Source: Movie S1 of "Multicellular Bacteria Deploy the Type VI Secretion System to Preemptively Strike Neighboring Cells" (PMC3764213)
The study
The authors use transposon mutants, competition assays and live-cell microscopy to ask what underlies the Dienes line, a visible boundary long known to form between swarms of different P. mirabilis isolates.

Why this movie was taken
To watch two swarming populations directly on a swarm agar plate. Wild-type strain HI4320 (printed HI4230 in the caption) constitutively expresses GFP (green). Mutant 9C1, made from the same strain and carrying a transposon insertion in gene PMI0756, constitutively expresses dsRed (red). Both colours label the cells of each strain; neither is a viability or activity reporter. The strains were spotted on opposite sides of the plate. Four panels show the same field: merged fluorescence (top left), brightfield (top right), green channel (bottom left) and red channel, displayed orange (bottom right). The printed clock runs from 00:00 to 29:23, probably minutes:seconds (units not stated). No scale is given.

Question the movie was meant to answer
How do the two swarming populations and their edges behave over time, and how are the green and red cells distributed relative to each other?

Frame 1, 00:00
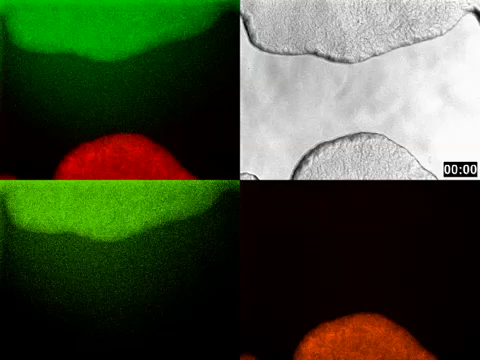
*Proteus mirabilis* swarms as a collective. On agar, short swimmer cells differentiate into long, densely flagellated swarmer cells, which align into rafts and advance in a thin, wet film, alternating migration with consolidation. Swarms of one strain normally merge when they meet, whereas swarms of different isolates stop at a Dienes line, so the cells must be able to tell self from non-self. Here the parent, HI4320 (GFP), faces its own mutant, 9C1 (dsRed). The two differ essentially by one insertion in PMI0756, so the experiment probes whether losing that gene changes how the cells behave when the swarms meet.

At this point the populations have not met. Each swarm is a dense, textured sheet of cells with a sharp, dark rim in brightfield, probably the edge of the fluid film that carries the cells. HI4320 presents a broad, uneven front, while 9C1 advances as a rounded lobe with a second, smaller lobe beside it, as expected when rafts push out locally. Bare agar separates them. The faint GFP haze over it is probably scattered light, since brightfield shows no cell layer there. Each label is confined to its own swarm, so no mixing is visible; one frame cannot show whether either front is moving.

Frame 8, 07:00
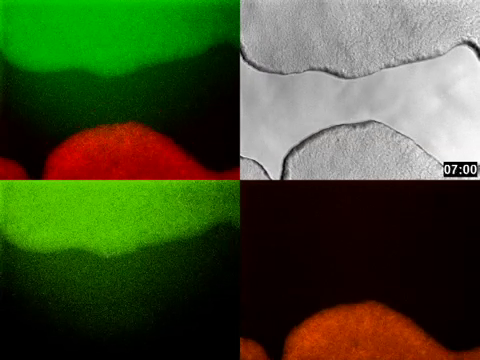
Both swarms are actively migrating: each front moves steadily onto bare agar, and together they close a little over a third of the gap along their shortest separation. The 9C1 lobe advances about four-fifths as far as the leading HI4320 front, so the PMI0756 insertion has not abolished swarming. Any difference at contact therefore need not come from an immotile mutant. Flagella probably drive this by circulating cells and fluid within each film and pushing its rim outward, while growth alone would add little in about seven minutes (if the clock is minutes:seconds).

9C1 also spreads sideways. Its main lobe widens, a low shelf of dsRed cells appears along one flank, and the smaller lobe grows until only a narrow cleft separates the two. If that cleft closes, it will show how 9C1 meets itself, a useful comparison.

The faint GFP signal over the 9C1 tip is probably scattered light rather than mixing, because cell-free agar still separates the strains. Neither front visibly halts or turns away, so there is no sign yet of recognition at a distance.

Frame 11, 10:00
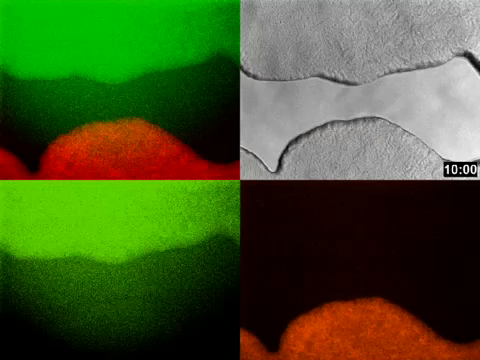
Both swarms keep migrating toward each other, and their closest approach shrinks by about another quarter with no clear slowing. HI4320 still moves slightly faster than 9C1. Its recessed stretches advance more than its leading bulge, so its front is evening out, probably because cells and fluid spread sideways through the continuous film.

9C1 gives a first hint of how it meets itself. The cleft between its two lobes fills from the base and is now a shallow notch, with dsRed cells continuous beneath it and no dark seam visible there. That fits self-merging without PMI0756, although these are probably lobes of one swarm, and the swarm behind them may simply be advancing into the notch.

GFP signal over 9C1 strengthens, but it rises over the bare agar too and shows no step at the 9C1 rim. It is still best read as scattered light, since brightfield shows a cell-free gap. The strains have not met, so boundary formation remains untested.

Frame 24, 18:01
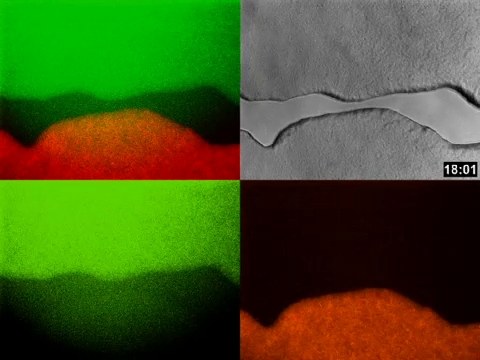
Both swarms keep migrating and their closest approach shrinks to about a quarter of what it was, but a thin strip of cell-free agar still separates them. HI4320 now does most of the closing: its leading bulge advances about twice as far as the 9C1 tip, and both leading points seem to slow a little in the last few minutes.

This does not look like 9C1 stalling as a whole. Its recessed notch and flank advance two to three times as far as its tip, and the recesses of HI4320 also catch up with its bulge. Each film is therefore evening out, probably because flagella-driven cells and fluid spread sideways and surface tension smooths the rim. A local response to the approaching neighbour is possible, but nothing here separates it from this flattening.

The 9C1 notch keeps filling with dsRed cells and leaves no seam. GFP signal still crosses the 9C1 rim without a step, so it is not evidence of mixing.

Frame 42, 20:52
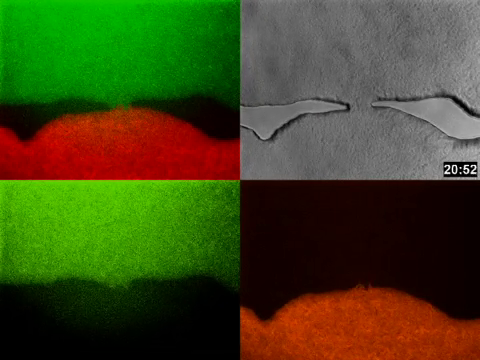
The two swarms have made contact. HI4320 and 9C1 creep across the last strip of agar until their rims touch at one point, around 20:22 to 20:37. Their films then fuse into a bridge that widens within seconds, far faster than either front was advancing. Surface tension probably pulls the joined fluid sideways, carrying cells into the opening.

Both strains enter the bridge: GFP bulges into it, while the smooth dsRed rim breaks into short wisps, probably small groups of swarmer cells. The signals meet raggedly, so slight intermixing is likely, but nearly all cells remain on their own side. Brightfield shows continuous cell texture across the bridge and no dark seam, so first contact does not visibly exclude either strain. Any boundary that depends on recognition would have to develop later.

GFP haze over 9C1 fades along with the HI4320 signal, supporting scattered light. This dimming cannot be read as cell death, because GFP does not report viability.

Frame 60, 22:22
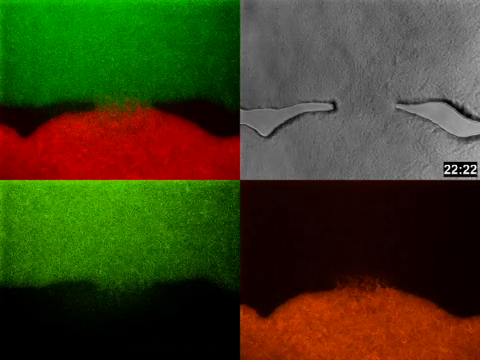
The two swarms are zipping together sideways from their contact point, and their cells now intermix in a shallow zone. The bridge widens steadily to about two and a half times its earlier width, opening faster on one side, while the unfused rims advance only slightly. Surface tension at the bridge's edges probably pulls the film sideways as the swarms feed in cells and fluid.

9C1 no longer ends in a smooth rim here. Its dsRed wisps multiply, change shape between frames and reach about as far as the former HI4320 front, probably as groups of swarmer cells carried by flagellar motion and fluid flow. Dark gaps open in the dsRed just behind the old 9C1 rim where GFP overlaps, so HI4320 is probably entering too.

Brightfield still shows no seam, so neither strain is visibly excluded. Intermixing increases cell–cell contact, which contact-dependent recognition or killing would need. *P. mirabilis* is known from other work to kill non-kin on contact, but these labels cannot reveal killing.

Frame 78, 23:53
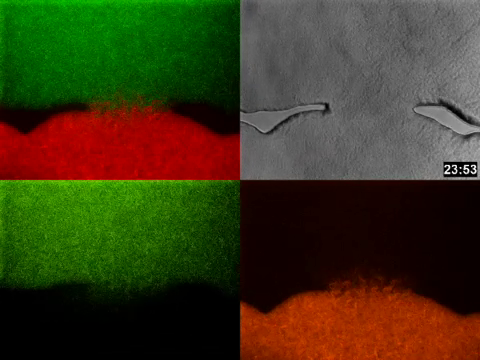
The swarms keep fusing and the mixing zone spreads sideways faster than it deepens. The bridge widens by almost half, somewhat slower than before and still mostly on one side, and dsRed wisps appear wherever fresh 9C1 rim meets HI4320. Each new stretch of contact therefore seems to let cells cross almost at once.

The exchange now looks two-way. 9C1's wisps become longer and more numerous and reach a little farther into HI4320, probably as motile rafts carried along by swirling fluid. At the same time dsRed thins behind the old 9C1 rim by about as much as it has gained ahead of it, while the midpoint of the dsRed border stays in place. Brightfield shows no cell-free space there, so HI4320 cells have probably moved in, although sparse GFP cells are hard to see against scattered light.

Most cells stay on their own side, but dense packing and the short contact time could explain that without recognition. Brightfield still shows continuous cell texture and no seam, so there is no visible Dienes boundary yet.

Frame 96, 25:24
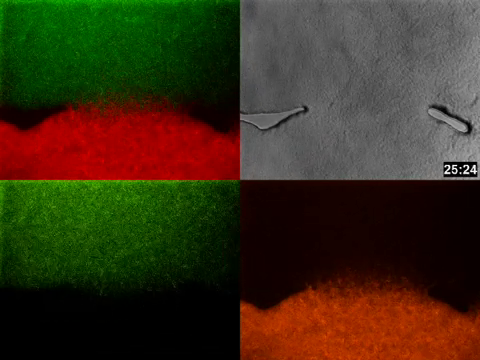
HI4320 and 9C1 are now joining at more than one place. Around 24:08 their films also meet at the far side of the wider gap, enclosing a pocket of bare agar that shrinks from both ends. The original bridge widens by about 40%, now from both sides. Swarm flow and surface tension probably close these gaps together, so neither front visibly holds back from its neighbour.

Within the mixed zone, 9C1's long wisps give way to finer, more scattered dsRed flecks that still change from frame to frame, as if rafts are breaking up or being stirred in among HI4320. The band lengthens along the contact and deepens by roughly a fifth where contact is oldest, so exchange continues but remains local.

GFP's bulge into 9C1 flattens, leaving a few bright threads, probably single cells or small rafts, at its edge. This is not good evidence that HI4320 is losing ground: GFP dims by about 30% across its whole swarm, probably from bleaching, and the midpoint of the dsRed border has not moved either way. Nor is it evidence of killing. Brightfield still shows no seam or Dienes boundary.

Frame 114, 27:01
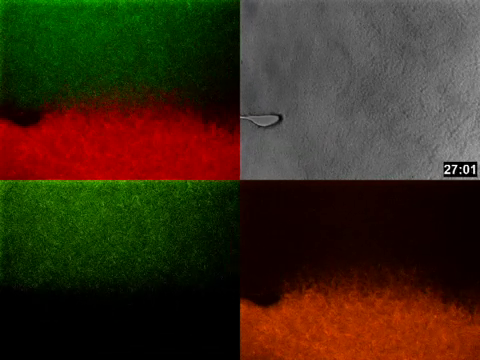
HI4320 and 9C1 finish sealing one side of their border. The pocket of bare agar shrinks steadily from its ends and disappears between 26:31 and 26:46, leaving continuous cell texture and no scar in brightfield. The remaining gap also retreats. Its end becomes blunt, while its neck near the field edge narrows to a thin line as the two rims approach there too. Surface tension could explain this rounding and pinching, with both swarms supplying cells and fluid.

At the newly sealed contact, 9C1's smooth rim quickly breaks into ragged dsRed wisps, repeating what happened at first contact. Wisps now fringe nearly the whole joined border but reach little farther into HI4320, so mixing is still spreading mainly sideways.

A band dim in both labels remains where the pocket closed, although brightfield shows cells there. GFP is weak on that whole side, so this is not evidence of an excluded zone or dead HI4320. No Dienes boundary is visible.

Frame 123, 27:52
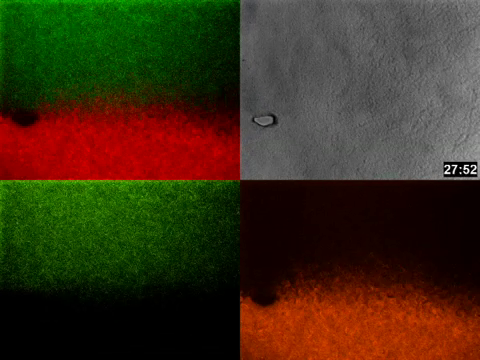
HI4320 and 9C1 now border each other along the whole visible front, apart from one small island of bare agar. The narrow neck closes between 27:22 and 27:32. The trapped island then shortens by roughly a quarter in 20 seconds while its width changes little, so it becomes compact. This repeats how the earlier pocket closed and fits surface tension pulling in the film's pointed ends while the swarms supply cells and fluid. Brightfield shows continuous cell texture where the neck was, so neither strain holds back there.

Along the older contact, 9C1's border stays ragged. Its dsRed flecks form a finer, more diffuse fringe, and dark gaps persist among them, probably where HI4320 cells or rafts have slipped in. The fringe deepens only slightly and its midpoint stays in place, so stirring continues without either strain clearly gaining ground. GFP brightens abruptly across all of HI4320 by 27:22, too fast and too uniform for new cells or new protein, so this is an imaging change. There is still no Dienes boundary, but contact has lasted under eight minutes on this clock, perhaps too short for one to develop.

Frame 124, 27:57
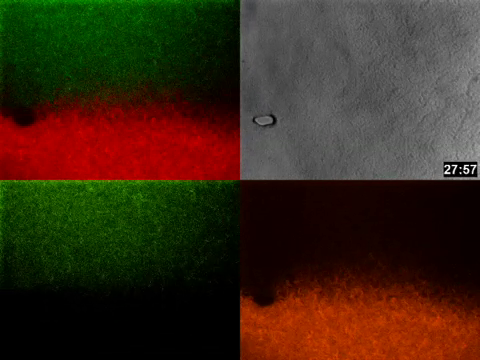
HI4320 and 9C1 keep stirring along their joined border, with little net change in five seconds. Individual dsRed flecks in the fringe take new shapes while the fringe as a whole stays at the same depth. That is fast enough to need flagellar motion and fluid flow rather than growth, and it fits cells being shuffled locally without either strain gaining ground. The trapped island of bare agar becomes slightly more compact, so the film is still closing in, but only a little over this interval.

GFP drops by about a quarter across HI4320, including far from 9C1, and its lower edge therefore seems to fade back. This is unlikely to be killing, retreat or bleaching: it undoes an equally abrupt swarm-wide rise about half a minute earlier, while dsRed barely changes and brightfield is no sharper or softer. A change in GFP illumination or exposure is likelier. Brightfield keeps continuous cell texture across the contact, so there is still no visible Dienes boundary.

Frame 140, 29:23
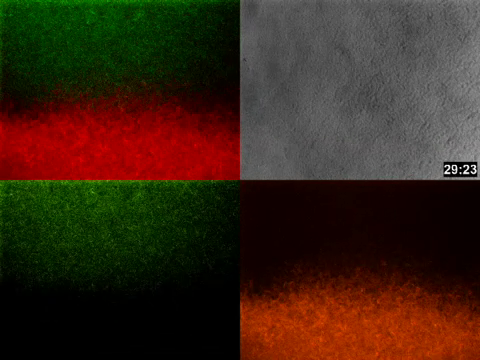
HI4320 and 9C1 finish merging: the last island of bare agar rounds up by about 28:43, shrinks to a dot by 28:58 and is gone by 29:08. Surface tension favours this rounding and closure, while both swarms probably supply the fluid and cells. Brightfield shows continuous cell texture with no scar. The dsRed notch there fills in by 29:23 with ragged wisps, so this last contact mixes as the earlier ones did.

Elsewhere, dsRed flecks keep rearranging, and dark gaps make the outer 9C1 layer look more porous, probably because HI4320 is being stirred in. The fringe deepens slowly, mostly on the 9C1 side at the oldest contact, where it is now roughly four times as deep as the intact 9C1 rim was. Its midpoint has hardly moved, which fits two-way mixing, but GFP is too dim to prove HI4320 entry.

About nine minutes after first contact, neither strain has excluded the other and no Dienes boundary is visible. In other work HI4320 does form a Dienes line with 9C1, whose disrupted gene, *pefE*, encodes immunity to HI4320's type VI secretion attack [PMC5714391]. Recognition of this kind therefore does not stop the films from meeting, and a boundary could develop later in the mixed zone. The movie ends without showing one, and these labels cannot reveal killing.

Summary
*P. mirabilis* swarms are dense films of motile cells and fluid, probably driven by flagella. From 00:00 to 18:01, wild-type HI4320 and its PMI0756 mutant 9C1 both migrate across bare agar. HI4320 does most of the late closing, and both fronts become more even. Neither swarm turns away, so no recognition at a distance is visible.

The films touch at one point around 20:22–20:37 and fuse within seconds. The join then zips sideways, probably pulled by surface tension while both swarms supply cells and fluid. A second contact forms around 24:08. The enclosed pocket closes by 26:46, and the last island of agar is gone by 29:08.

Wherever the films join, 9C1's smooth rim breaks into changing dsRed wisps among HI4320 cells. This mixing spreads along the border and also deepens, quickly at first and then slowly, until the fringe is roughly four times as deep as the intact rim. By 29:23 brightfield shows continuous cell texture, with no Dienes boundary about nine minutes after contact.

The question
The movie answers clearly how the edges behave: both advance (00:00, 18:01), meet, fuse and seal completely (23:53, 27:01, 29:23). Neither strain excludes the other on contact.

It answers only partly how the cells are distributed. Most cells stay on their own side, with a ragged mixed fringe between (23:53–29:23). dsRed cells moving beyond the old 9C1 rim are clear. HI4320 entry into 9C1 is likely, because dsRed is lost behind that rim about as fast as it appears ahead of it, but GFP dims and scatters too much to prove it.

It does not show whether a Dienes line forms later, whether cells are killed, or what PMI0756 does, because there is no self-meeting control or viability reporter. In other work the gene disrupted in 9C1, *pefE*, encodes immunity to HI4320's type VI secretion attack, and HI4320 forms a Dienes line with 9C1 [PMC5714391].

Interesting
1. Film fusion outpaces front migration (20:22–20:52), so physics may set how quickly contact-dependent weapons gain targets. I am fairly sure of the speed difference, less of surface tension as its cause. Tracking beads and cells at contact, with flagella inhibited or surfactant added just beforehand, would separate the forces.

2. The fringe deepens on both sides of a nearly fixed midpoint, fast in the first two minutes and then more slowly (20:37–29:23). Random stirring of two motile swarms would do this, although killing or packing could also slow it. I am confident about the deepening and the fixed midpoint, but not about what replaces the lost dsRed. Swapping labels, tracking single cells and comparing self-meetings would test this.

3. A band weak in both labels lies along some late contacts although brightfield shows cells there (27:01, 29:23). GFP already falls off toward the edges of the field before contact, and dsRed partly enters the band, so dim HI4320 is likeliest. Thin film, cells losing fluorescence or an incipient boundary remain possible; my confidence is low. Flat-field imaging, a membrane-integrity dye and hours of follow-up, with a type VI secretion mutant, would distinguish these.

